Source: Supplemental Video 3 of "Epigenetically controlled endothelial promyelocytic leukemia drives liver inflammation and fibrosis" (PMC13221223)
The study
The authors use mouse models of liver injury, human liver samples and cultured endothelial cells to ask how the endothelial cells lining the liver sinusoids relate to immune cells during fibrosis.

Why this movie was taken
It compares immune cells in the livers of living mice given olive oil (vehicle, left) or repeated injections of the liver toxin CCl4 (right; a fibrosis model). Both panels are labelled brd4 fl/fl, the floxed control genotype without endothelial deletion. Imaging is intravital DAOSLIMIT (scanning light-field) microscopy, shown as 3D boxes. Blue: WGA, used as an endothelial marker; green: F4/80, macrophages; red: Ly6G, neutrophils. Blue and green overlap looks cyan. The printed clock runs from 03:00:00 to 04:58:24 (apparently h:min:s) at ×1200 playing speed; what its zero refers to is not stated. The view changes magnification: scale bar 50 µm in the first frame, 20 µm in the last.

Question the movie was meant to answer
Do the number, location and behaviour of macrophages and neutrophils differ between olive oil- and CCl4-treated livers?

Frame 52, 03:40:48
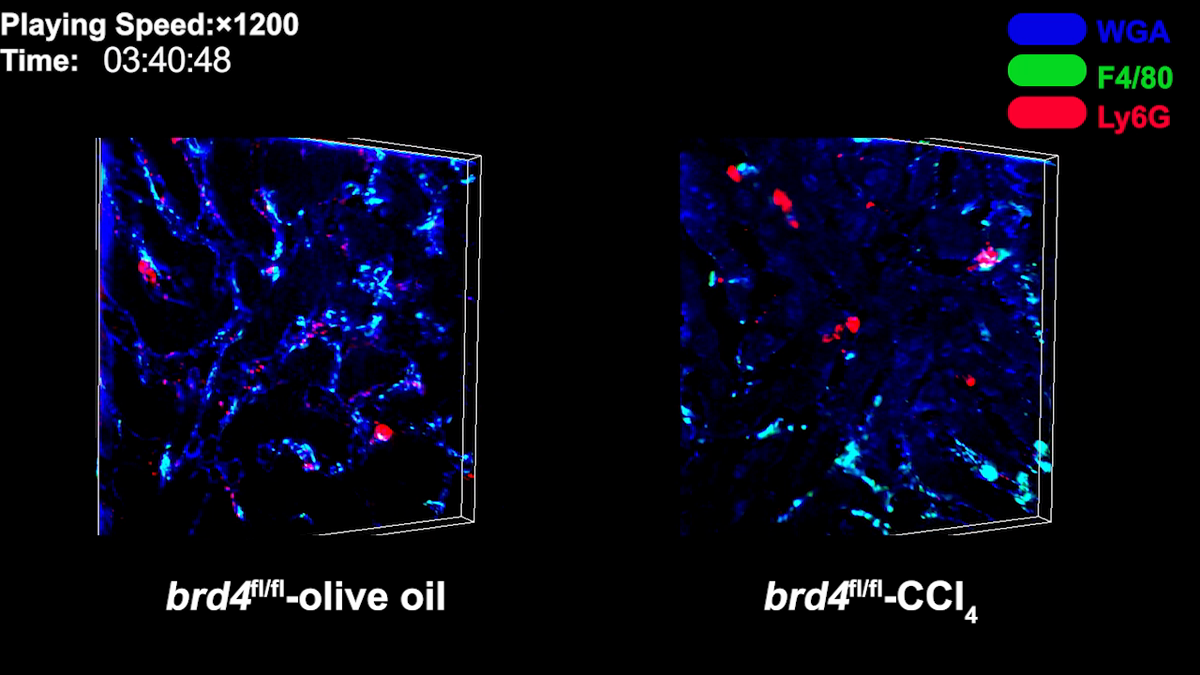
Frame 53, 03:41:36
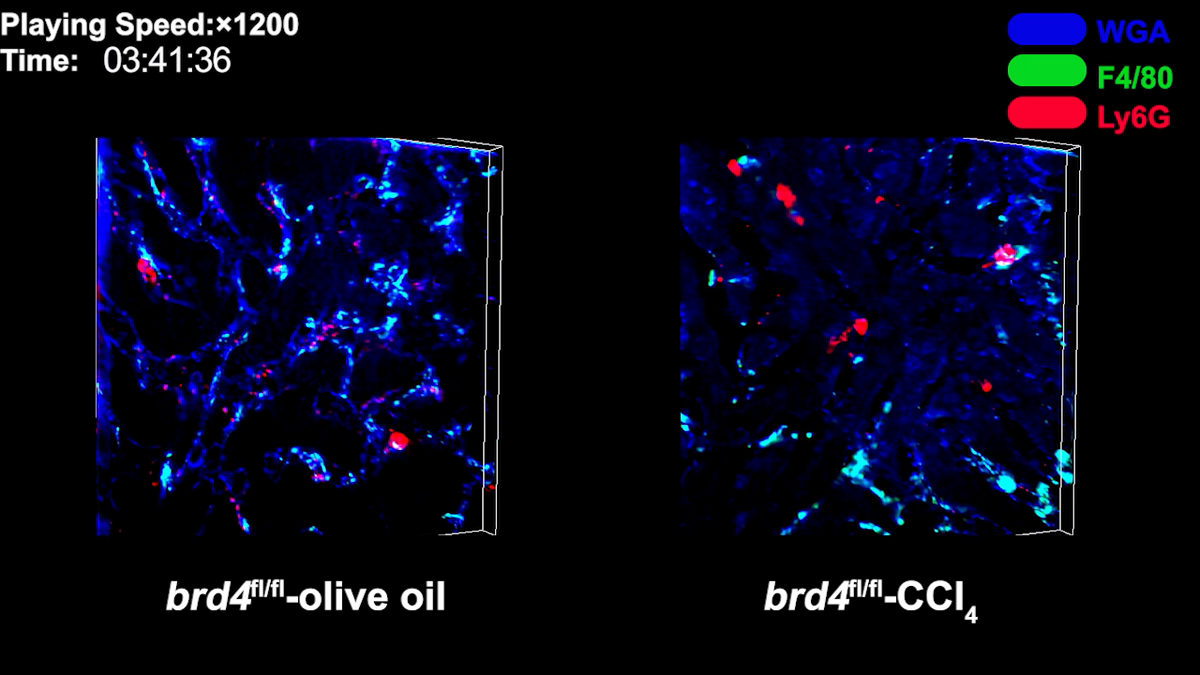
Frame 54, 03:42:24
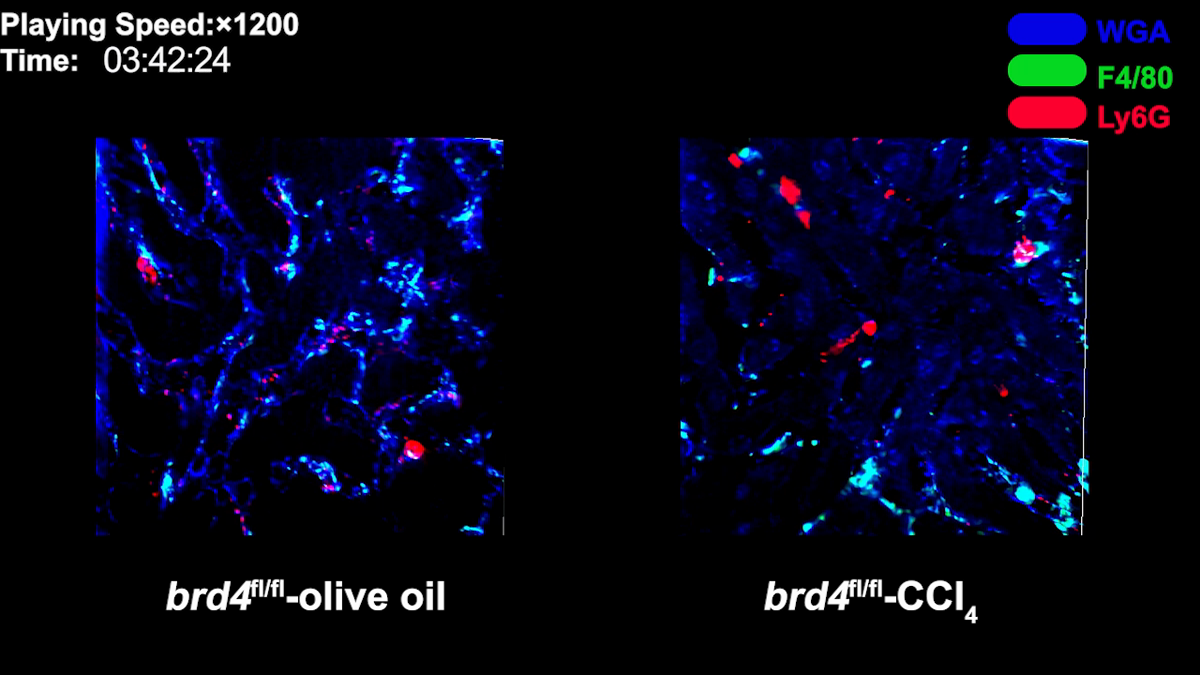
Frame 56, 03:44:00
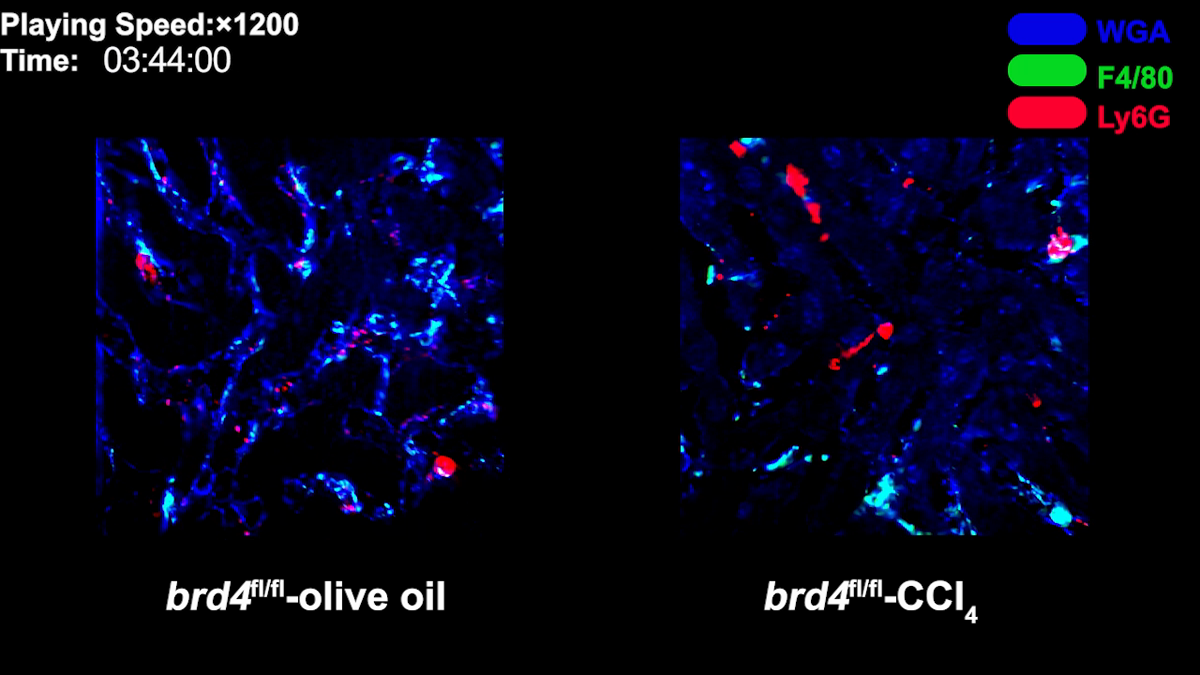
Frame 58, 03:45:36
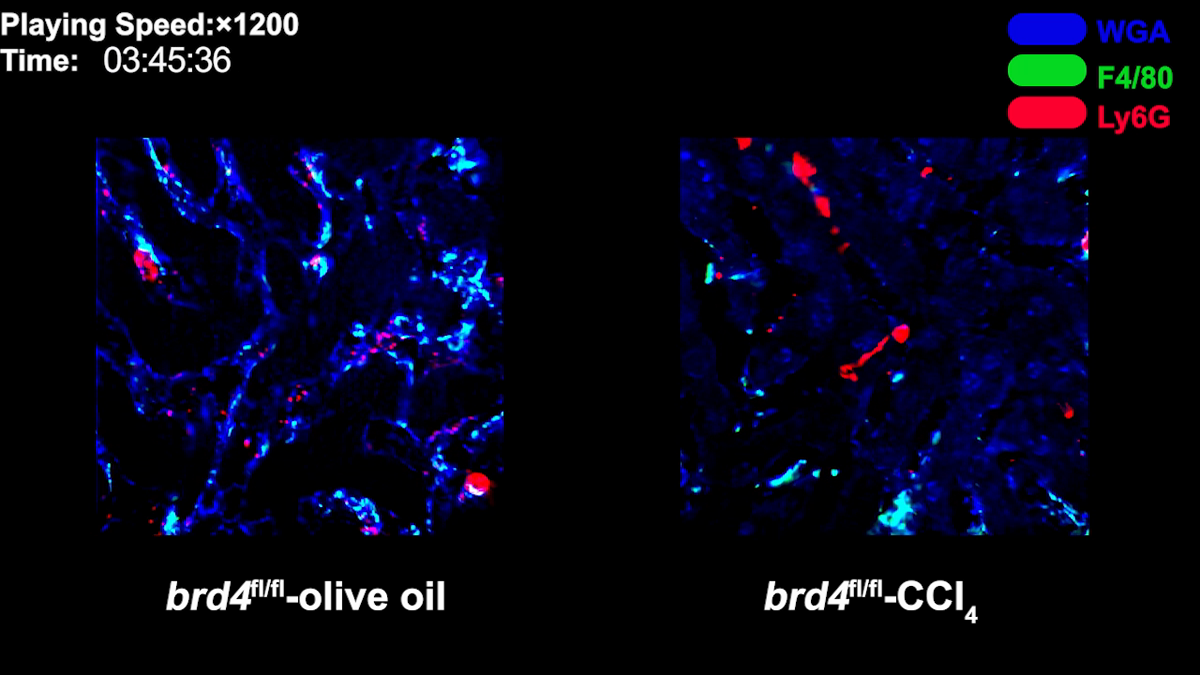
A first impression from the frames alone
A neutrophil holds a thin extension for about 25 minutes, then empties its whole body into it. Seen: the rounded body stays in place while Ly6G forms a nearly continuous process by about 03:44. The process thickens and forks, and the body disappears into it after about 04:09, with the bulk ending about 50 µm away. Known: crawling neutrophils usually extend and retract over seconds to a few minutes, so so long an uncoupling of front from rear is unusual. Inference: a rear anchor, or a constriction blocking the nucleus, may store the cell in a stretched state until it is released. Two cells in one channel remain possible.

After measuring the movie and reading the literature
Parked neutrophil beside strand: one cell or two?
In one scarred mouse liver, one round neutrophil stays in place for about 26 minutes next to a 50 µm neutrophil-stained strand and then merges with it and leaves, but a small gap for most of that time means it may be two cells and the movie cannot decide.

This is one event in one movie, and the tests that would decide it (a nuclear dye, raw 3D contact, true volume) cannot be run on this file.

Seen: in the CCl4 liver a round Ly6G body stays within 3-4 µm of its place, relative to a fixed macrophage spot, for about 26 minutes (frames 54-86). A Ly6G strand reaching about 50-60 µm lies to its lower left, forks and thickens. In frames 87-95 the body merges with it and leaves. The printed clock fits the stated one-minute interval. The timing and shapes described by the first reader are therefore right.

Not established: that body and strand are one cell. In 22 of 23 unique frames from 64 to 88 they are separated at four red thresholds, mostly by 1.5-6 µm; in frames 54-63 this is so in only 3 of 10, so a faint bridge is present early. The same test reports a join at frame 89.

Area evidence cuts both ways. Body and strand areas are anti-correlated (r = -0.68, 23 frames), as transfer from body to strand would give. Yet from frame 70 to 88 the strand gains about 179 µm² while the body loses about 46. These are projections of a saturated signal, not volumes. After the merger, two body-sized masses are clear at frames 102 and 114, but only 12 of 44 unique later frames show two, and 32 show one. A mass arriving from another depth could mimic a split. Other compact Ly6G objects vary too much in size, 42-174 µm², to serve as a one-cell ruler.

I lean to two neutrophils in one path, one parked and one elongated (about 57%), with a single tethered cell close enough to keep (about 33%). A rear anchor or nuclear constriction is untested either way; WGA does not outline a lumen here.

No other opened movie carries Ly6G (0 of 3), so repetition is untestable. The paper reports only increased infiltration and counts: Fig. 1D shows an earlier view of the field, and Fig. 7C has no neutrophil label. Nearest in print are sausage-shaped neutrophils crawling in skin capillaries, Ly6G-labelled liver neutrophils leaving fibres, and rear attachments lasting about 12 to over 30 minutes in muscle venules. What remains new is at most one ambiguous liver example, so interest is low.

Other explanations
1) One neutrophil with a thin tether, its rear anchored or its nucleus blocked for about 26 min (first reader). For: anti-correlated areas (r = -0.68, n = 23), early low-level bridging, strand axis aimed at the body, body appears to pour along the strand at 89-95, one mass in 32 of 44 later frames. Against: gap in 22 of 23 frames 64-88, body still about 112 µm² when the strand is about 340 (frame 85), two equal masses at 102 and 114. About 0.33. Anchor or constriction as cause: untested.
2) Body plus a shed fragment or anuclear cytoplast that it re-joins. For: fragmentary start. Against: the strand exceeds the body in projected area and itself forks and thickens. About 0.06.
3) Rendering artefact of zoom, depth crop or background removal. For: strand appearance changes around 77-80 with the view; the gap itself could be one. Against: the strand is present through every view, with stable fixed landmarks. About 0.04 for the whole event.

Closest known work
Nearest: PMC4192594 (passages opened): neutrophils in skin capillaries under 10 µm wide, 'elongated like sausages', crawling back and forth; same elongated form, but skin with S. aureus. PMC11994454 (passages opened): related light-field imaging, Ly6G plus WGA in living mouse liver, neutrophils migrating along vessels and leaving retraction fibres; same tissue and labels, but thin trailing fibres. PMC13694715 (passages opened): cremaster venules, 35% of wild-type tethers at least about 10 µm, wild-type detachment about 12 min, over 30 min in about 80% of perivascular Gpr84-/- neutrophils; long single-cell holds are known, at vessel exit. PMC10431918 (passages opened): delayed uropod detachment with elongation during extravasation. PMC13419584 (passages opened): lung neutrophils stop, elongate and resume; elongated anuclear cytoplasts. PMC3808352, PMC9630475: abstracts only, uropod retraction defects. Left as new: at most one unresolved example of a 26 min parked body with a 50 µm strand in a fibrotic liver.

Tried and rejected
Clock error and drift: rejected. Volume conservation: unusable, signal saturated and projected area changes with shape; total area in the window also ranges 154-422 µm² after frame 95. My earlier statement that one compact neutrophil here measures 115-130 µm² is withdrawn: other compact Ly6G objects have medians of 66 (n = 7 measurements, left CCl4) and 72 µm² (n = 4, olive oil), range 42-174, some probably fragments. My earlier statement that the body does not shrink is withdrawn: it falls from about 149 to 110 µm² before it moves, with partial recovery. The gap for frame 62 at thresholds 20 and 40 (about 10 µm) probably measures the wrong neighbour. Lumen or constriction: WGA too faint here to outline a channel by eye; not measured.

